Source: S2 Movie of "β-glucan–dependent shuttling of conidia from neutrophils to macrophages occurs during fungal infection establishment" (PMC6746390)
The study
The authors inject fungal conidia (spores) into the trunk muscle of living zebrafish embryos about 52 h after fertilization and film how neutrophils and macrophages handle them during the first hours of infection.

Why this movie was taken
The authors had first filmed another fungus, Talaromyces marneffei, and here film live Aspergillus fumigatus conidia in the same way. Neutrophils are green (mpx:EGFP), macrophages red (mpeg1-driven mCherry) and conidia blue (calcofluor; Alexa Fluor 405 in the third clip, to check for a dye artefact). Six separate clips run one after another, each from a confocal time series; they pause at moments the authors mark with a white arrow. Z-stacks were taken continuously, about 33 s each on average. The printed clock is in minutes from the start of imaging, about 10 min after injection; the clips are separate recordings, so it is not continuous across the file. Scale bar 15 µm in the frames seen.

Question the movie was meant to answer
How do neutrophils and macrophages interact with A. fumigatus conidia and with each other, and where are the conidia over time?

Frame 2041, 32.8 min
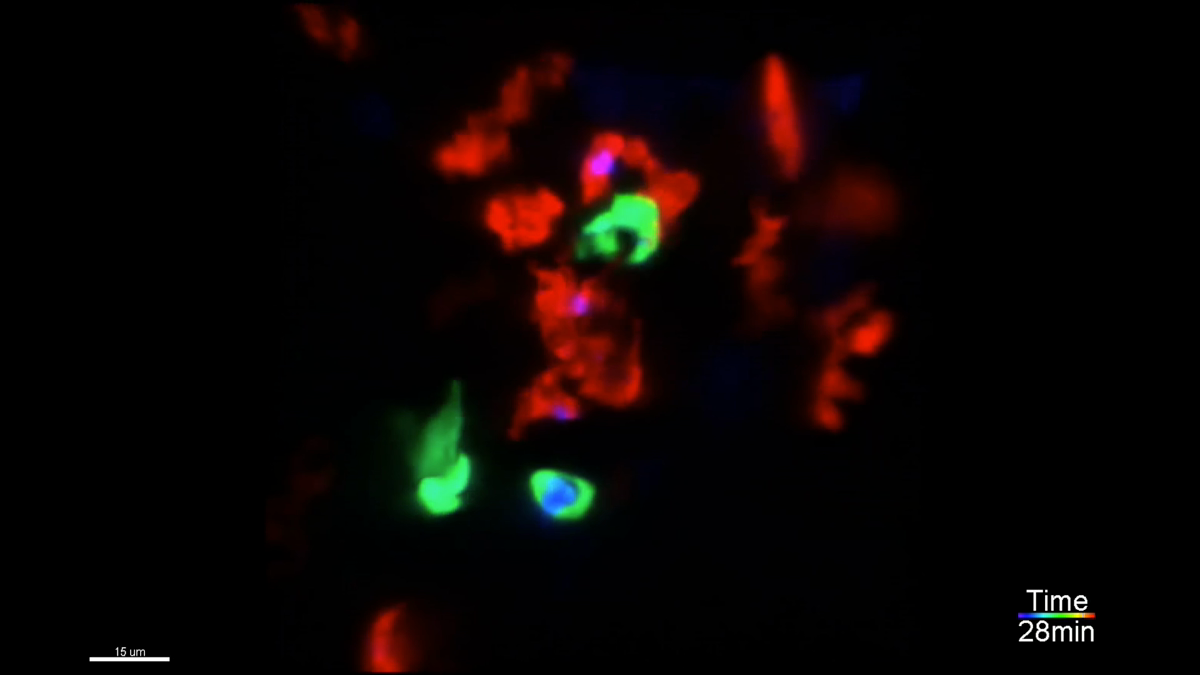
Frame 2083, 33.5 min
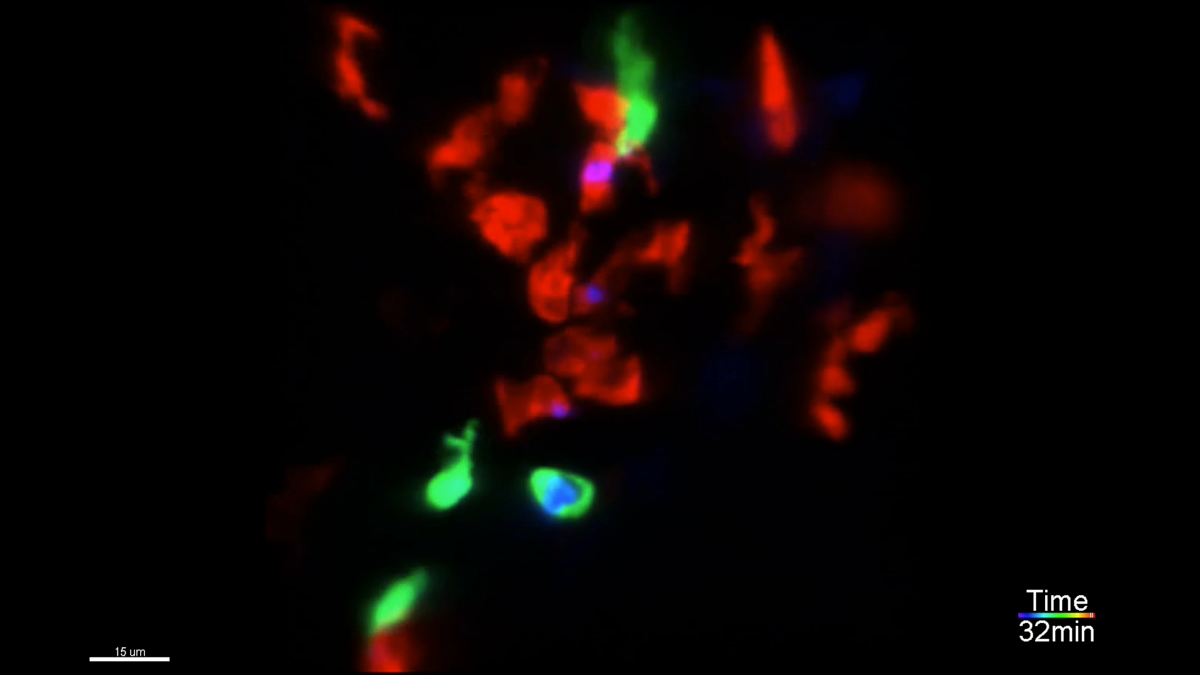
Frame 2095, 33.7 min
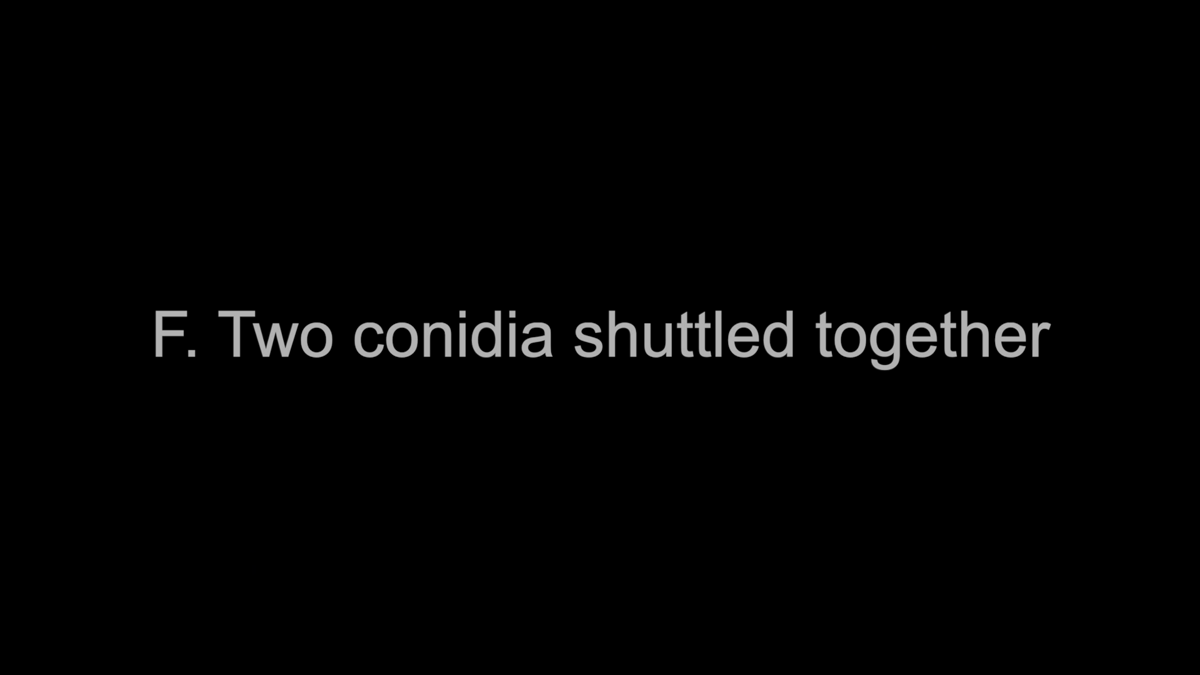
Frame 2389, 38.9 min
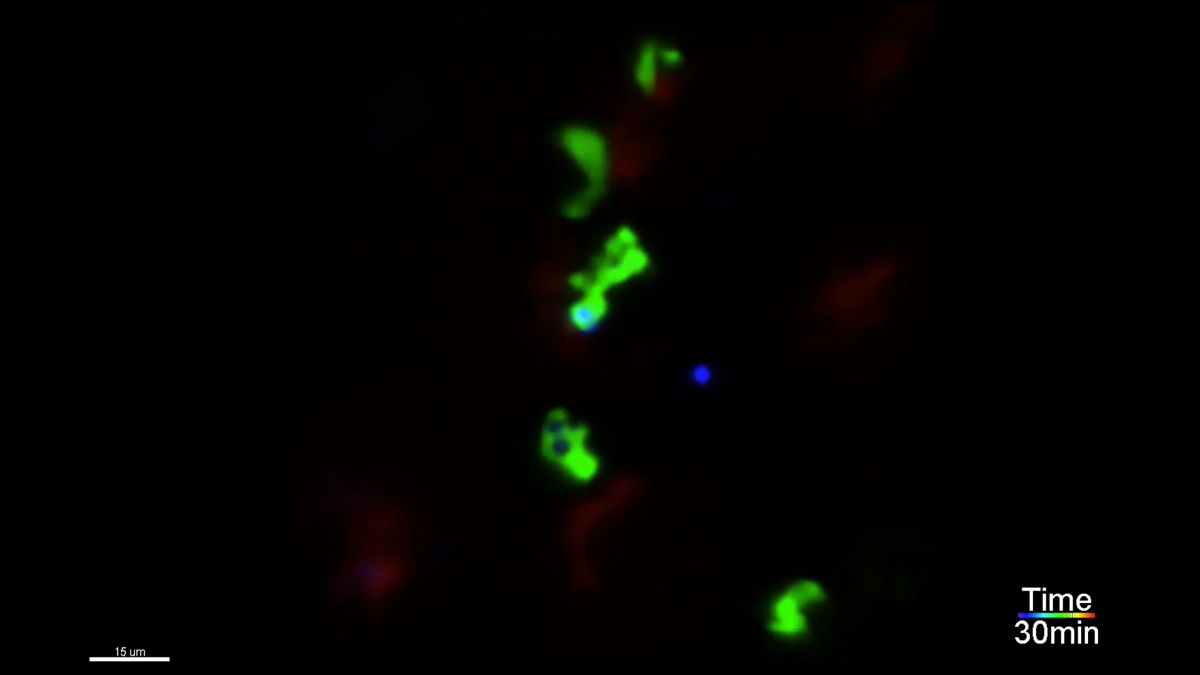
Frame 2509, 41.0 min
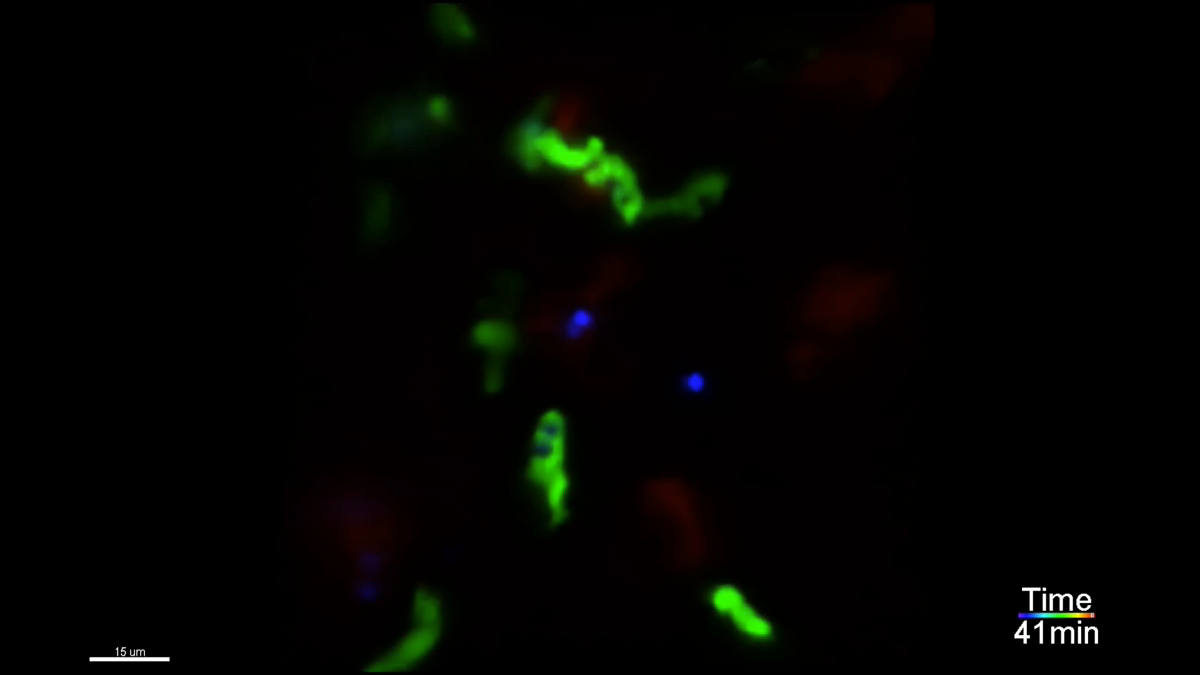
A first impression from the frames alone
A neutrophil keeps two conidia in a necked knob long before handing them over. At 9 and 18 min the pair sits in an EGFP-rimmed knob outside the main cell body. Faint mCherry borders it around 15-18 min without taking it, and the spores pass only after the body stretches away at about 30-37 min. Cargo therefore looks segregated in an appendage well before release, and macrophage proximity alone does not trigger transfer. Inference: this may be a pre-release compartment or a cytoplast-like bud that needs donor polarisation to let go.

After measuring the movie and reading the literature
Neutrophil holds spores on stalk before handover
In one filmed event, a fish neutrophil held two fungal spores on a narrow stalk for over 20 minutes, kept them when a macrophage came alongside, and handed them over only after they had moved to the tip of its body.

Limits first. This is one long event in a projection. The cell's neck is green in 36 of 36 frames, but the rim around the spores falls to the bleed level of a free spore in 8 of them, so enclosure is not proved in these pixels. Of 14 handover events looked at, 2 show a clear necked knob, 2 a brief or broad one and 10 none evident.

What is seen is still clear. In the sixth clip a neutrophil carries two Aspergillus spores in a small lobe held off its body. It is there from the first frame, not only from 9 min, and lasts 20-25 min. The spores lie 5-7 um from the dense body edge; the waist is clearly narrow, about 1.3 um, only at 17-20 min. Measured against a free spore, the pair shifts 1.4 um net in 20 min, and other spores confirm the shared drift.

A macrophage arrives while the lobe is in place. With bleed removed, red is about 20 um away until 9 min and within 0.4-1.6 um of the spores, in projection, at 12.5-18 min. Nothing is transferred. The reader's second point holds for this event.

The end differs from the reader's story. Between about 24 and 28 min the lobe is lost and the spores move 8-9 um to the tip of the same bright cell. The authors' arrow follows at 32 min and green is gone from the spores by 37 min. In 7 of 7 late frames green over them equals that of the free spore. A packet of cytoplasm was therefore not handed over; a thin membrane coat could be missed.

Knobs cannot be said to predict or cause release: most handovers seen lack one, and only one non-releasing carrier was measured.

The paper lists this as shuttle 60-1 without a still, and plots its carriage and its contact of more than 12 min before transfer. It describes drawn-out tethers, suggests the uropod, and its model puts spore relocation after macrophage signalling. Fig 4C gives only pooled distances. What I did not find there is a knob present before visible macrophage approach and lost before release. How it formed lies before the clip.

Most likely (0.6, inference): a tail-like lobe of a stationary neutrophil. It is a modest new case of a known behaviour, resting on one long event and one short 3D example.

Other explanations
1. Compartment needed for handover (0.07). For: a knob precedes release in 2 events. Against: no evident knob in 10 of 14, and here it is gone before release.
2. Cytoplast-like bud passed on whole (0.02). Against: green equals the free spore in 7 of 7 late frames; only a thin membrane coat could be missed by the cytosolic reporter.
3. Ordinary lobe folded in projection (0.13). For: no side view, neck often near 3 um. Against: waist persists over many z-stacks; S3D is rendered in 3D.
4. Spores stuck to the surface or in a half-closed cup on a short process (0.18). For: rim at bleed level in 8 of 36 frames. Against: spores appear as green-rimmed holes at 2191, 2296, 2311; the authors required z-stack proof that conidia lie inside the donor.
5. A second neutrophil takes the pair at 25-28 min: unlikely by eye, since the bright cell keeps the pair frame by frame, but not excluded between stacks.
Separate claim, 'macrophage proximity alone does not trigger transfer': 1 of 1 event here (0.85 for this event), and already plotted by the authors (Fig 5A, 5D).

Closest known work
Nearest, opened in part: PMC6746390 (source). Same event; extensions, uropod idea and delay after contact are theirs. Left as new: in 1 event the displaced, necked spores precede visible macrophage approach and the knob is lost before release. PMC6010348 (opened by keyword): zebrafish T. marneffei infection; searched words gave only a cited title on lateral transfer during macrophage death. PMC13419584 (preprint, opened by keyword): motile anuclear neutrophil cytoplasts associate with bacteria in mouse lung; no stalked cargo in the passages read. Abstracts only: PMC3174955, Neisseria attached outside on the neutrophil uropod; PMC2965768, HIV Gag carried in T-cell uropods to target contacts; PMC4490561, bead-like protrusions of dying monocytes.

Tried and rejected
Cytoplast-like bud with cytosol: rejected. Direct knob-to-macrophage release: rejected for this event, because the pair first moves to the body tip. Raw red near the neutrophil is mostly bleed and was subtracted. Residual green on spores is bleed, equal on the free spore. My earlier statement that green never breaks between lobe and body was too broad: it holds for the neck (36 of 36) but not for the rim around the spores. Neck widths after frame 2361 are invalid because the knob was gone. Clip B's spore in a small green body that later moves alone was not counted: it may be a separate or partly imaged neutrophil.

